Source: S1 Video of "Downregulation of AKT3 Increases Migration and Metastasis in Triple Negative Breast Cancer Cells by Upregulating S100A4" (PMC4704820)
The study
The authors use isoform-specific shRNAs, delivered by lentivirus, to deplete one or two of the three AKT kinases (AKT1, AKT2, AKT3) in the human breast cancer line MDA-MB-231, and test what each isoform does in cell migration and metastasis.

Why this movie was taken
It is a representative live recording from the scratch assays. Cells were grown to about 90% confluence, the layer was scraped with a 200 µl pipette tip, and the medium was replaced to remove detached cells. Left panel (label "shRNA: SCR"): control cells with scrambled shRNA. Right panel (label "shRNA: AKT 2,3"): cells with AKT2 and AKT3 both knocked down. The images look like greyscale transmitted light; no fluorescent marker is mentioned. One image every 5 min at 37°C and 5% CO2; the partly cropped clocks at the top appear to show time of day, on the left from about 18:05 to about 08:10, roughly 14 h. No scale bar is given.

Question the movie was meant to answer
Does depleting AKT2 and AKT3 together change how cells move and how the scratch closes, compared with control cells?

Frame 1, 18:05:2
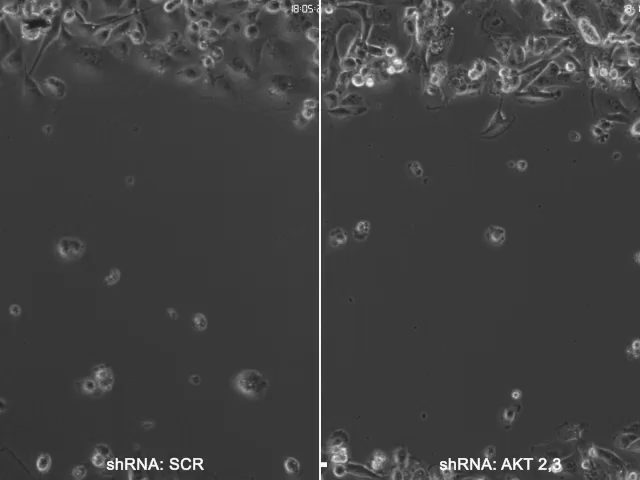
The system is two wounded layers of MDA-MB-231 cells, a mesenchymal breast cancer line known to have little E-cadherin and weak cell-cell junctions. Such cells usually fill a scratch as loosely connected individuals: Rac and Arp2/3 drive actin-rich lamellipodia forward, integrins grip the substrate, and myosin II retracts the rear. AKT kinases, recruited to the membrane by PI3K-made PIP3, feed into this machinery and also into survival and growth. The isoforms are not interchangeable; in other breast cancer models AKT1 often restrains migration and AKT2 promotes it, though this depends on context. Depleting AKT2 and AKT3 leaves AKT1 as the main isoform, so the test is whether it can sustain migration.

Both layers are now newly wounded and the gaps essentially uncolonised. Flattened and spindle-shaped cells line the margins, mixed with rounded, refractile cells that are probably scrape-damaged or loosely attached, though some could be mitotic. The isolated round bodies in the gaps are probably leftover cells or debris. One knockdown cell already spreads a broad, fan-like front into the gap while a thin tail links it to the margin, so these cells can still polarise. The control's opposite margin is barely in view, so initial gap widths cannot be matched exactly.

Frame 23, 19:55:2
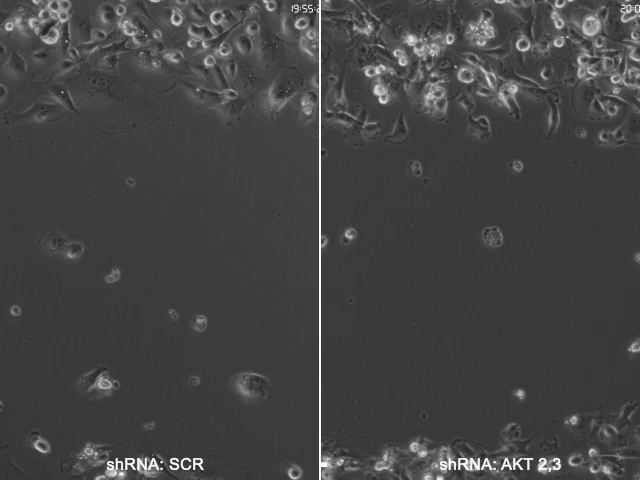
Both layers have begun to colonise the gap over nearly two hours, so cells with depleted AKT2 and AKT3 still start migrating, and neither layer has a clear lead. The control edge advances partly by spreading: one very large, thin cell pushes a broad lamella into the gap, probably by Arp2/3-driven actin assembly, while neighbours extend smaller pointed fronts.

The knockdown edge sends out smaller, separate cells that switch shape repeatedly. The early fan-shaped cell narrows and is drawn back to the margin. Fans then reappear there and slim down again, as expected when protrusion alternates with myosin-driven contraction, so not every protrusion yields net progress.

Two isolated control bodies flatten and send out lamellae, showing they are live cells, whereas most knockdown ones stay round. Bubbly, blebbing clusters also accumulate behind the upper knockdown edge. Apoptosis from reduced AKT survival signalling could explain them, but so could scrape damage or poor attachment.

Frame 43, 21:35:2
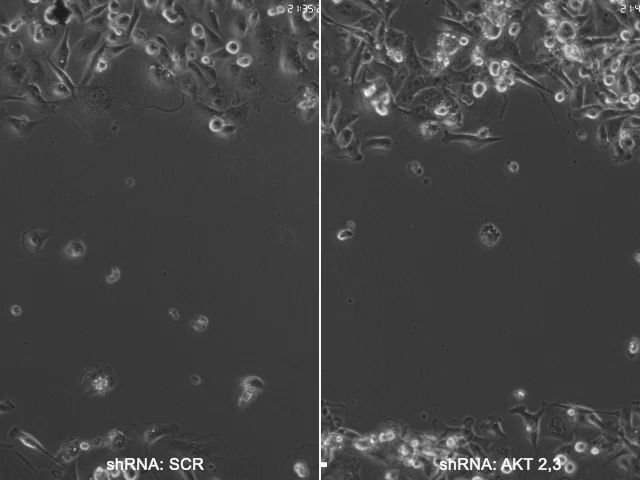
The knockdown cells keep migrating with little AKT2 and AKT3, though much of their motility is unproductive. The upper edges of both populations gain almost nothing on average, while both lower margins creep forward, the knockdown one somewhat more. The fan-shaped knockdown leader lets go of the margin within about half an hour and becomes a spindle lying parallel to the wound. It then lengthens and shortens almost in place, probably because its opposing protrusions compete with no dominant front. Neighbouring spindle cells reach into the gap and pull back, one leaving a long thin process. At the opposite margin, a branched cell extends several arms.

In the control, the giant cell holds its thin lamella without carrying the edge onward. A front cell rounds up at about 21:20 and stays round, through either detachment or mitotic entry. Near the lower margin, a cell that had rounded by 20:00 becomes two similar bodies at 20:35, most simply cytokinesis, so control cells divide while the wound is open. One isolated cell that had flattened has contracted again, while another now has a fan-like edge.

The bubbly knockdown cell in mid-gap keeps reshaping its surface without spreading, consistent with blebbing driven by cortical contraction, though it could also be dying.

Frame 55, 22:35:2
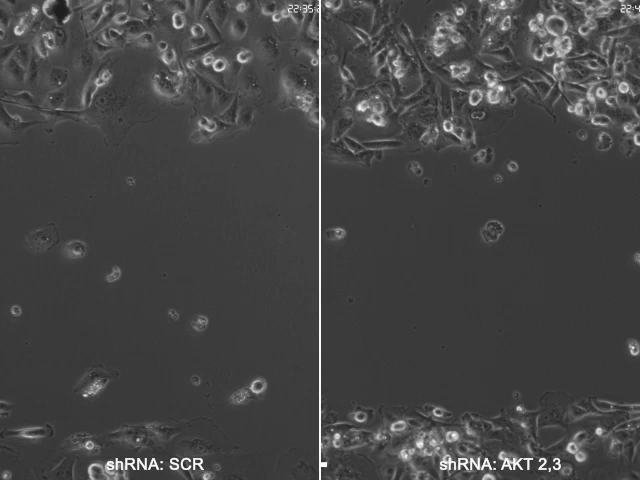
The knockdown cells can still commit to forward migration, but they do not reliably keep their hold on the substrate. The spindle lying parallel to the wound swings its front into the gap and stretches out for about half an hour, so the earlier stalemate between its ends was temporary. Then, between 22:15 and 22:20, it collapses into a round body where its tip had been, and soon becomes bubbly, probably as adhesion fails under cortical contraction. Apoptosis is possible, but one blebbing cell cannot show that AKT loss caused it. Further along this edge, other front cells also round up, and the margin there falls back. Spreading persists elsewhere: a thin lamella fills a notch in the upper margin, and low fans creep from the opposite one.

In the control, the front cell that had been round since about 21:20 becomes two smaller round bodies at 21:50 that stay paired, so its rounding was mitotic. The giant cell extends its lamella slightly and the opposite margin spreads a broad thin sheet. One isolated cell flattens again and another elongates, but the fan-edged cell abruptly rounds up, through detachment or mitotic entry, so rounding is not unique to the knockdown. Both gaps remain wide open.

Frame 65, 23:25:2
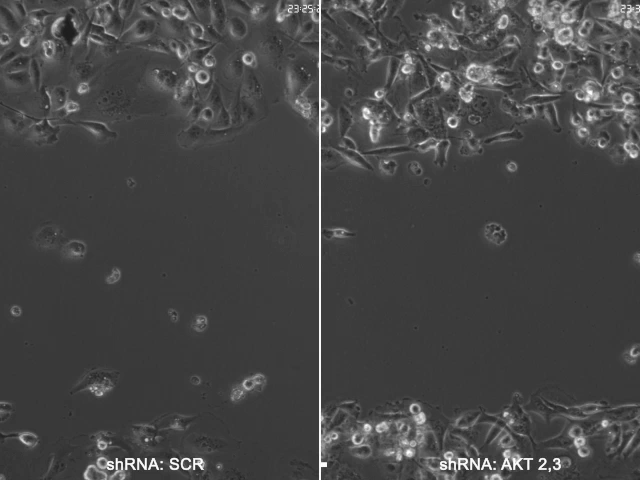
Rounding now looks reversible in some knockdown cells, so collapse need not mean death or permanent loss of adhesion. The bubbly body just beyond the upper margin appears to meet the edge again, re-spread over roughly 20 minutes and, after a brief contraction, become a spindle lying along it. That weakens the earlier suggestion of apoptosis. An isolated knockdown cell also rounds fully, then stretches into a bipolar spindle, so low AKT2 and AKT3 still permit integrin attachment and polarisation. The bubbly mid-gap cell still does not spread. Along part of the upper margin, spindle and block-shaped cells gain a little ground.

In the control, the giant cell's front retracts, and smaller fan-shaped and spindle cells now lead there, while neighbours rebuild a low lamella. A spindle at the opposite margin shortens into a tailed drop. The rounded control cell in the gap elongates into two lobes, making mitosis with cytokinesis the likelier explanation than detachment. Neither gap has narrowed much.

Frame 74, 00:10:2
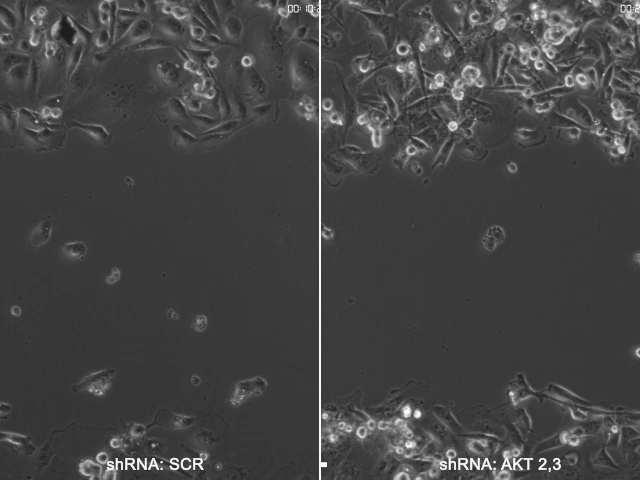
Knockdown cells can reset their polarity, with adhesion release followed by renewed protrusion. The spindle along the upper margin becomes a teardrop on a long tail, frees that tail by about 23:45, then opens a broad, curved fan beside the margin. Rear release probably lets Arp2/3-driven actin assembly build one dominant front, so low AKT2 and AKT3 do not block lamellipodia. The fan points partly along the wound, so its gain is modest. Nearby knockdown cells spread low lamellae, and a branched cell at the opposite margin reaches farther into the gap. The isolated bipolar spindle shortens again; the bubbly mid-gap cell elongates but does not flatten.

Control margins also spread, especially as a wide, thin sheet at the lower edge, while a flat isolated cell narrows into an elongated shape. The two-lobed control body flattens into a granular patch without clearly separated daughters, leaving the earlier mitosis reading unproven. Neither population shows decisive closure.

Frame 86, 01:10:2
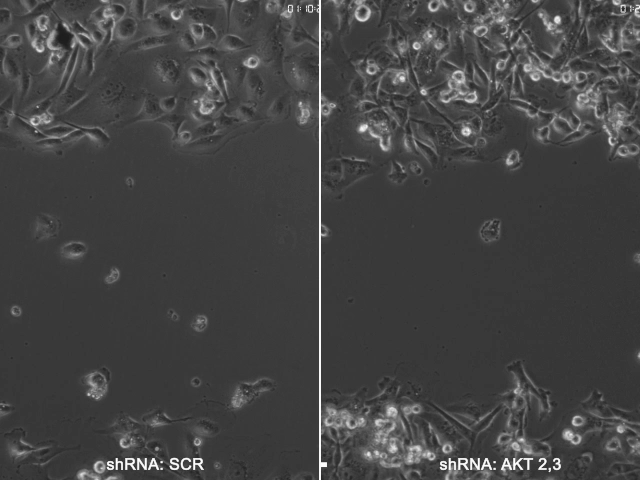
The knockdown cells again build a front but fail to hold it on the substrate. The curved-fan cell at the upper margin keeps its spread front for about 20 minutes, then pulls away and rounds up just beyond the edge, probably as cortical contraction outpaces integrin adhesion. It does not stay collapsed: within another half hour it becomes a small teardrop beside the isolated round cell, and by now the two touch. Behind it, a broad thin cell keeps its lamella while a spindle stretches along the margin. At the opposite edge, the branched cell reaches slightly farther, and formerly edge-parallel spindles separate and change direction. The mid-gap cell still reshapes without spreading.

Control cells show comparable instability. The lower thin sheet draws back into separate, pointed cells, and one isolated cell contracts, while another reopens a fan and a third elongates. A low lamella advances modestly at the upper edge. Protrusion and collapse largely cancel, so neither gap closes appreciably.

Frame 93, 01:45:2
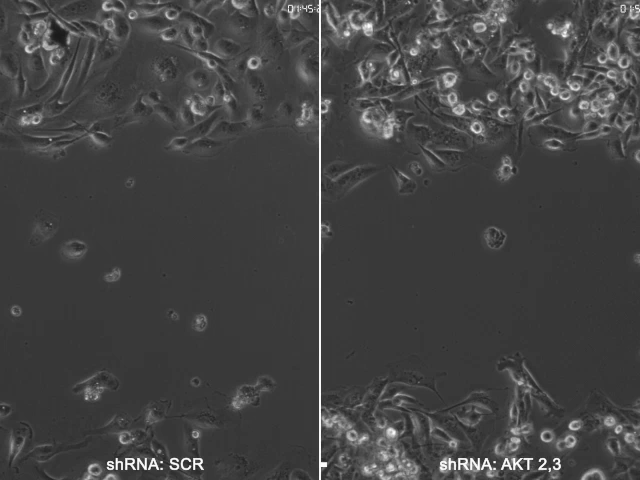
Both populations can rebuild a front-rear axis after contracting, but they convert this into only small, local advances. Further along the upper knockdown margin, a compact cell beside another round body opens a broad front into the gap while its narrow rear points back toward the layer, within about 15 minutes. Remaining AKT1, or residual AKT2 and AKT3, may support this polarisation. The small teardrop that had met the isolated round cell does less well: from about 01:20 it spreads a ragged foot into the gap, loses its visible link to the margin and moves slightly outward, then by 01:45 is bubbly, with its round neighbour still pressed against it. Renewed cortical contraction or weak adhesion could explain this, and so could early death. At the opposite margin, a knockdown lamella spreads forward and spindles flatten beside it, the clearest edge gain here. The mid-gap cell still changes shape without flattening.

In the control, the low upper lamella withdraws, leaving more compact spindle cells along the edge. Near the opposite margin, a rounded cell spreads a crescent-shaped front with its granular body behind, so control cells recover from contraction too. Both gaps stay wide.

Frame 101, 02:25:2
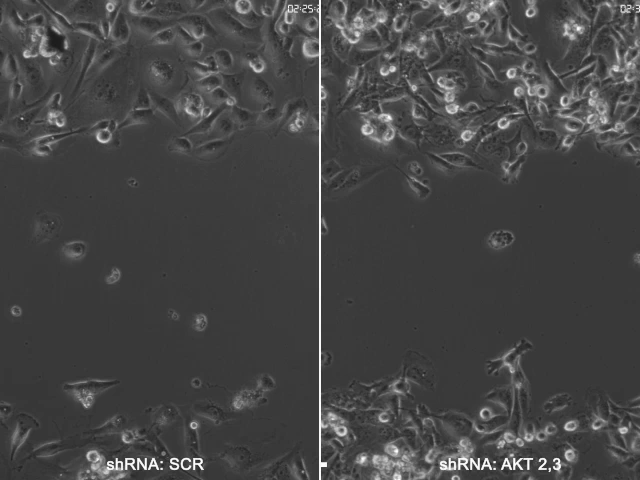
Knockdown cells again recover from rounding. The cell that had turned bubbly beyond the upper margin pushes out a small, ragged front after about 02:05 and by 02:25 has finger-like tips facing the gap, by which time a rounded cell from the margin has come up against its rear. That argues against early death and suggests that blebbing gives way to actin-driven protrusion as adhesions re-form. Its fan-fronted neighbour does the reverse: the front narrows and the cell becomes a tailed spindle, shifting only slightly outward.

At the opposite knockdown margin, the long side arm of the branched group thins to a tether with a small separate cell at its end, and the tether is gone by 02:15. The arm therefore probably belonged to, or joined, a neighbour that let go, while the leading end forks farther into the gap. A nearby lamella also rounds forward, and one margin cell rounds up by 02:05 and stays round. The mid-gap cell still does not flatten.

In the control, the crescent-fronted cell stretches its front into a wide, straight bar with the granular body behind, so it polarises but moves little. One upper-margin cell rounds up by about 02:05 and stays round, through mitotic entry or detachment. The isolated control cells barely change, and both gaps stay wide.

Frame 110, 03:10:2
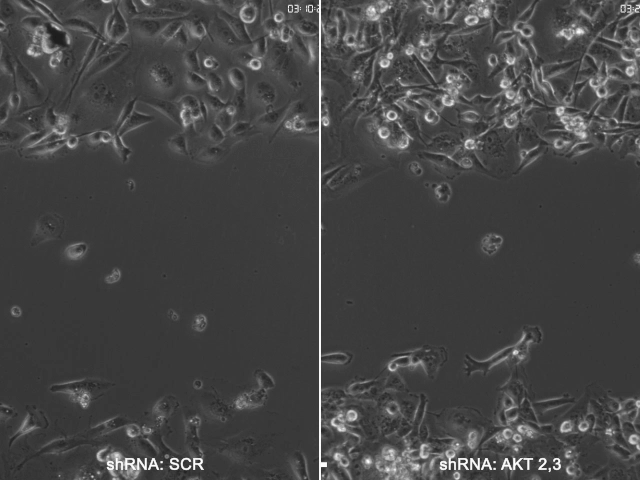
The lower knockdown margin now sends cells off as separate migrants, as expected where cell-cell adhesion is weak. The branched group's long trailing stalks shorten and thin from about 02:45. By 02:55 its body is nearly clear of the layer, probably because myosin-driven contraction overcomes the rear adhesions. It ends stretched obliquely between two opposed tips, one forked, and could be one cell with competing fronts or two cells joined end to end. Nearby, a lamella-bearing cell narrows to a spindle, leaves the margin and re-opens a fan. The cell that had rounded at this margin gives way to a cluster of smaller round bodies by about 02:40, so it probably divided.

The upper knockdown margin stays unstable. The tailed spindle rounds up within about 10 minutes and remains bubbly, while the finger-tipped cell withdraws to the edge, rounds, then becomes a spindle there. A thin lamella beside it persists. The mid-gap cell still only reshapes.

In the control, the rounded upper-margin cell becomes two smaller round bodies at 02:30, which stay side by side, so its 25 minutes of rounding were mitosis and its daughters have not yet re-spread. Beside them, a spindle pushes a pointed front into the gap. The bar-fronted cell tapers with little displacement, and the isolated cells hardly move.

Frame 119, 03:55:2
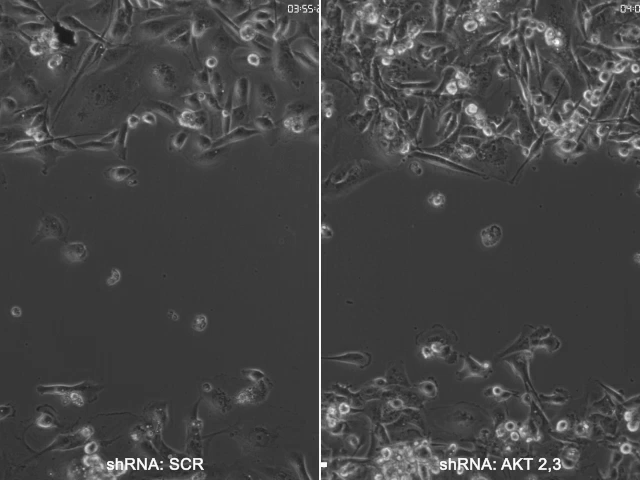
The cells disperse from both wounds as individuals, and control cells now do this as clearly as the knockdown. A pointed spindle at the control's upper margin spreads a faint front from about 03:35 and by 03:55 lies free in the gap. Beside its origin, another control cell rounds up from about 03:25 and is replaced at 03:55 by two small, similar-sized round bodies, so mitosis with cytokinesis is more convincing than detachment.

In the knockdown, the obliquely stretched body thins in the middle and separates into a compact cell and a fan-fronted one. It never rounds first, so two joined cells pulling apart fits better than a division or than one cell with competing fronts. A spindle from the layer now reaches toward the fan. Nearby, a migrant contracts, then reopens a broad, gap-facing fan within about 20 minutes, so low AKT2 and AKT3 still allow rapid re-spreading.

The upper knockdown margin barely advances, because one spindle lengthens mostly along the wound. The bubbly cells there and in mid-gap still do not flatten.

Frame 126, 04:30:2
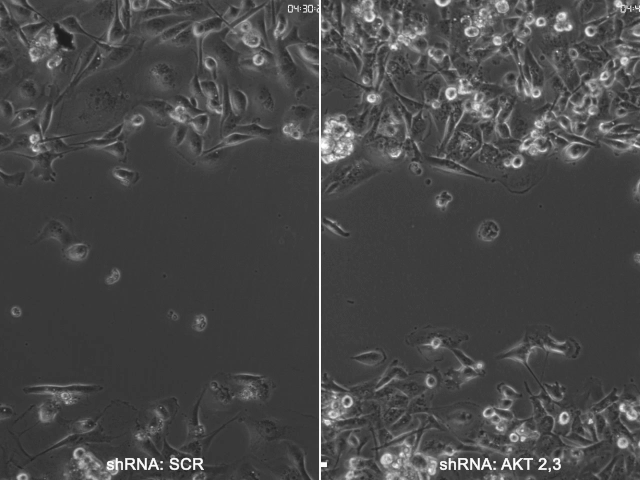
The knockdown cells turn a narrow protrusion into a broad lamella, so low AKT2 and AKT3 still allow rapid, probably Rac- and Arp2/3-driven, spreading. A spindle tip at the upper margin gives way from about 04:15 to a thin, ruffled edge, which by 04:30 is a wide sheet facing the gap. The bubbly cells beyond it still do not flatten. The bright cluster beside this margin appears within five minutes, too fast for local growth, so it is probably a loose aggregate that drifted in.

At the lower knockdown margin, the migrant's fan widens while a neighbour stretches toward it. The fan-fronted pair keeps its ground as the stalk to the layer thins, consistent with gradual rear release.

In the control, one of the two presumed daughters stays round; the other has probably re-spread into the margin. Nearby cells push small angular fronts forward, but the free cell barely travels. Two lower control cells flatten their leading edges into long bars with little displacement. Both gaps remain open, with the clearest new spreading in the knockdown.

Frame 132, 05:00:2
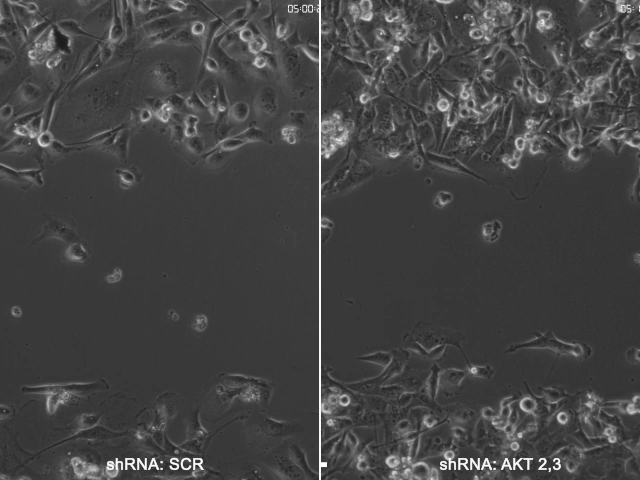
Knockdown cells round up for division even out in the gap, and this breaks up their partnerships. In the fan-fronted pair at the lower margin, the cell still tethered by a stalk rounds at about 04:35 into a large, smooth, bright ball. It hangs between partner and layer until 04:45, and by 04:50 lies at the margin below, where it stays round. Smooth, sustained rounding makes mitotic entry likelier than simple loss of adhesion; the stalk probably acted as a retraction fibre that drew the loosened cell back, though contraction alone could also explain the recoil. The other cell stays out as a spindle lying along the wound, with its broad front lost. Nearby, the migrant keeps its fan on a thin tail while cells behind it spread into a low advancing edge. At the upper margin, the lamella survives the half hour but moves forward very little, and the bubbly cells still do not flatten.

In the control, one upper-margin front withdraws and rounds. Another cell rounds by about 04:45 and is two-lobed at 05:00, suggesting cytokinesis, though the short rounded phase leaves doubt. The lower bars hardly move.

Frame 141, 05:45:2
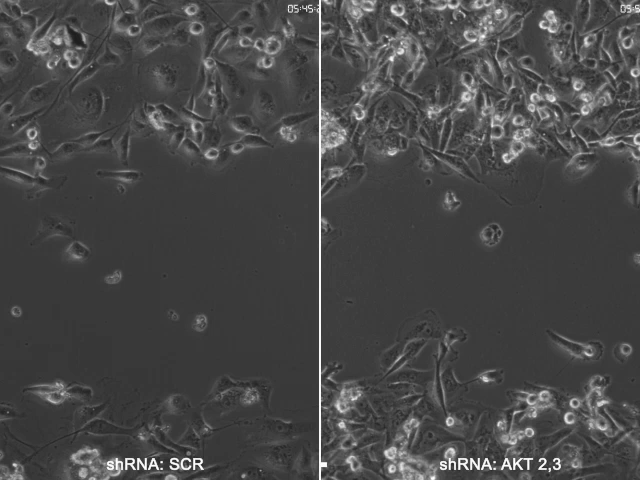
The lower knockdown margin now gains cells both by migration and by division. The cell that rounded on its stalk and fell back to the margin becomes two smaller round bodies by about 05:15, after roughly 40 minutes as a ball, so low AKT2 and AKT3 do not block mitosis. Nearby, the fan-fronted migrant keeps its lamella and gains a little ground, while a spindle behind it stretches from the layer and by 05:45 has a ruffled tip at or beside the front. The cells probably follow the leader through loose contacts, since this line has weak junctions, but nothing here shows adhesion between them. The spindle lying along the wound holds its long arm until 05:30 and loses it within five minutes. Such a snap suggests that contraction suddenly broke its last adhesions; the cell becomes shorter and oblique, with little gain toward the opposite margin.

At the upper knockdown margin, a rounded cell flattens within 10-15 minutes into a broad front facing the gap, further evidence that rounding is reversible. The older lamella holds, and the bubbly cells still do not flatten.

In the control, the free upper cell elongates along the wound, a neighbouring cell opens a fan, and one lower bar contracts. Both gaps remain open.

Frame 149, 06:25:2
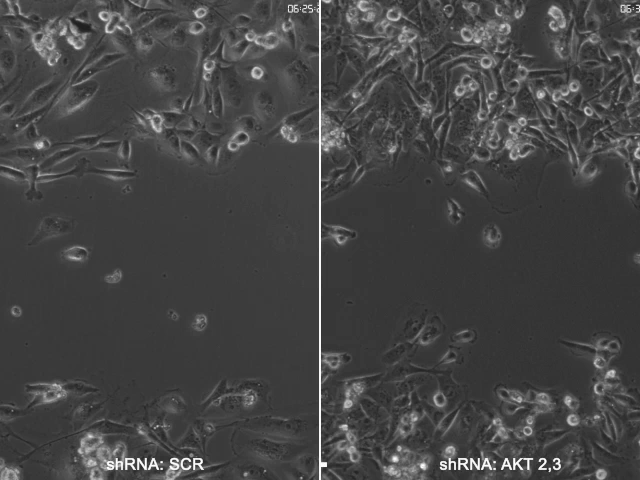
Knockdown cells at the upper margin again gain ground by letting go of their rear. The long spindle beside the broad lamella keeps its stretched tail until about 06:10, then shortens and lies just beyond the margin by 06:25, probably because myosin-driven contraction broke its rear adhesions. The lamella beside it holds and its edge creeps only slightly forward, so stable spreading and body translocation are separate steps here. One bubbly cell draws out into a small tapered shape, perhaps starting to re-attach; the mid-gap one still does not flatten.

At the lower knockdown margin, the ruffled-tip cell rounds by about 06:00, then becomes a small free oval, while the cell behind it shortens. The supposed following cluster is therefore loosening into individuals. The oblique spindle nearby now touches round cells extending from the layer.

In the control, the free upper cell meets a spindle reaching from the layer, and a forked foot points into the gap. A bright two-lobed body at the margin could be cytokinesis or two cells meeting. Both gaps remain open.

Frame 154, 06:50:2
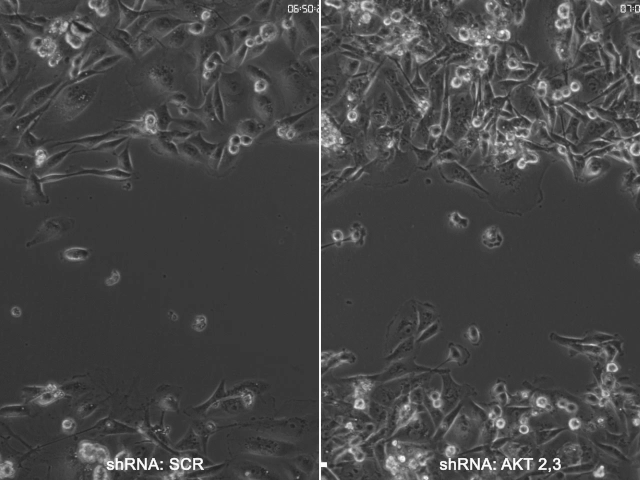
Knockdown cells are now spreading more than they translocate. Beside the upper margin's old lamella, which keeps its broad, rounded front, the newly freed spindle stays put and widens. Further along the margin, a second thin sheet that was already there holds its edge, so low AKT2 and AKT3 still permit persistent, probably Rac- and Arp2/3-driven lamellipodia. The tapered bubbly cell rounds again within five minutes, so it has not stably re-attached. It and the mid-gap cell keep reshaping their surfaces without flattening, as expected of contractile blebbing with weak adhesion.

At the lower knockdown margin, the fan-fronted migrant's rounded body flattens as its sheet reaches slightly farther into the gap, while the free oval stays compact. The round cells touching the oblique spindle re-spread into elongated shapes, again showing that rounding is reversible. Just inside this margin, a round knockdown cell is replaced at 06:30 by two smaller round bodies, probably another division.

In the control, the forked foot broadens into a blunt front with little gain. The two-lobed body now looks like two similar round bodies, favouring cytokinesis without proving it. Both gaps remain open.

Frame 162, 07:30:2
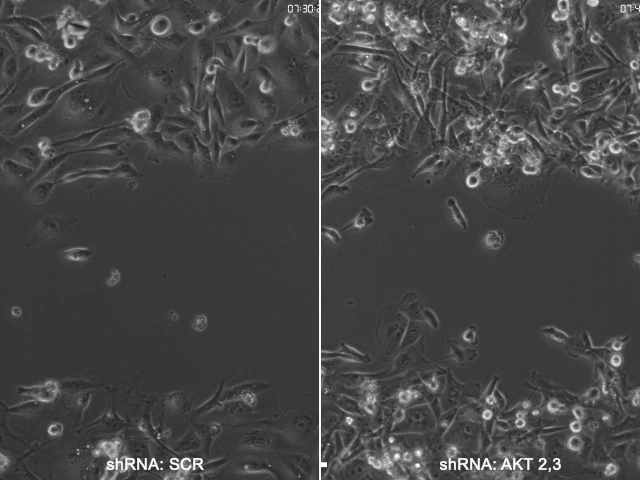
Knockdown cells keep switching between contracted and spread states, and two neighbours at the upper margin go in opposite directions. The bubbly cell beyond the edge lengthens from about 07:05 and is a smooth spindle by 07:30. Low AKT2 and AKT3 still let it suppress blebbing and polarise, probably as new adhesions form. The freed spindle beside the broad lamella instead holds its shape until about 07:15, then shortens and rounds up by 07:30, through adhesion loss or mitotic entry. Behind it, a round margin cell flattens into a spindle within about 15 minutes. The large lamella holds with little advance, and the mid-gap cell still does not spread.

At the lower knockdown margin, the migrant's sheet gains slightly, while the oblique spindle group loosens.

In the control, the forked foot contracts into an oval body. Paired round bodies at the margin disappear into flatter cells, consistent with re-spreading daughters, and a cell inside the layer rounds up, probably for mitosis. Both gaps remain open.

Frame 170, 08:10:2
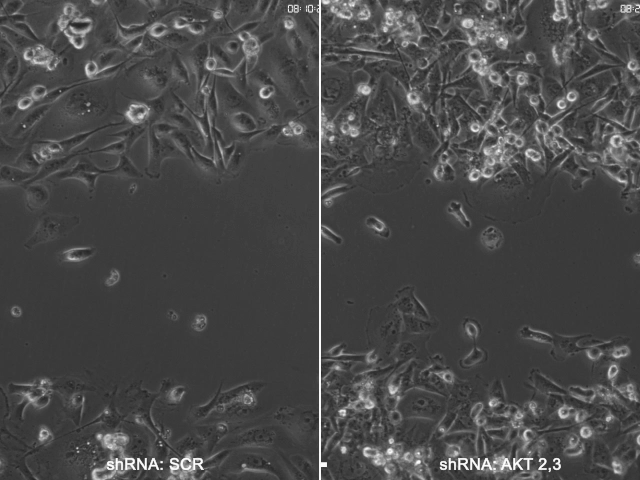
Both populations are still dividing 14 h after wounding. The knockdown cell that rounded beside the broad lamella stays round for about 25 minutes, elongates by 07:55 and is two smaller bodies by 08:05, so mitotic entry, not adhesion loss, best explains that rounding. A neighbouring spindle rounds at 07:35 and may also divide. In the control, the cell that rounded inside the layer appears as two bodies by 07:45. Low AKT2 and AKT3 therefore does not abolish division, and new cells can contribute to gap filling alongside migration.

Knockdown motility stays mostly unproductive: a tailed cell beyond the margin drops its tail by 07:50 and becomes a short bar, and the mid-gap cell never flattens. Lower down, two separate cells meet and stay linked by a thin bridge, while the fan group widens slightly and the oblique group stretches along the wound. Control spindles point short feet into the gap.

Neither gap closes. Knockdown cells produce the clearest local advances, but unequal density and starting width prevent a firm ranking from one movie.

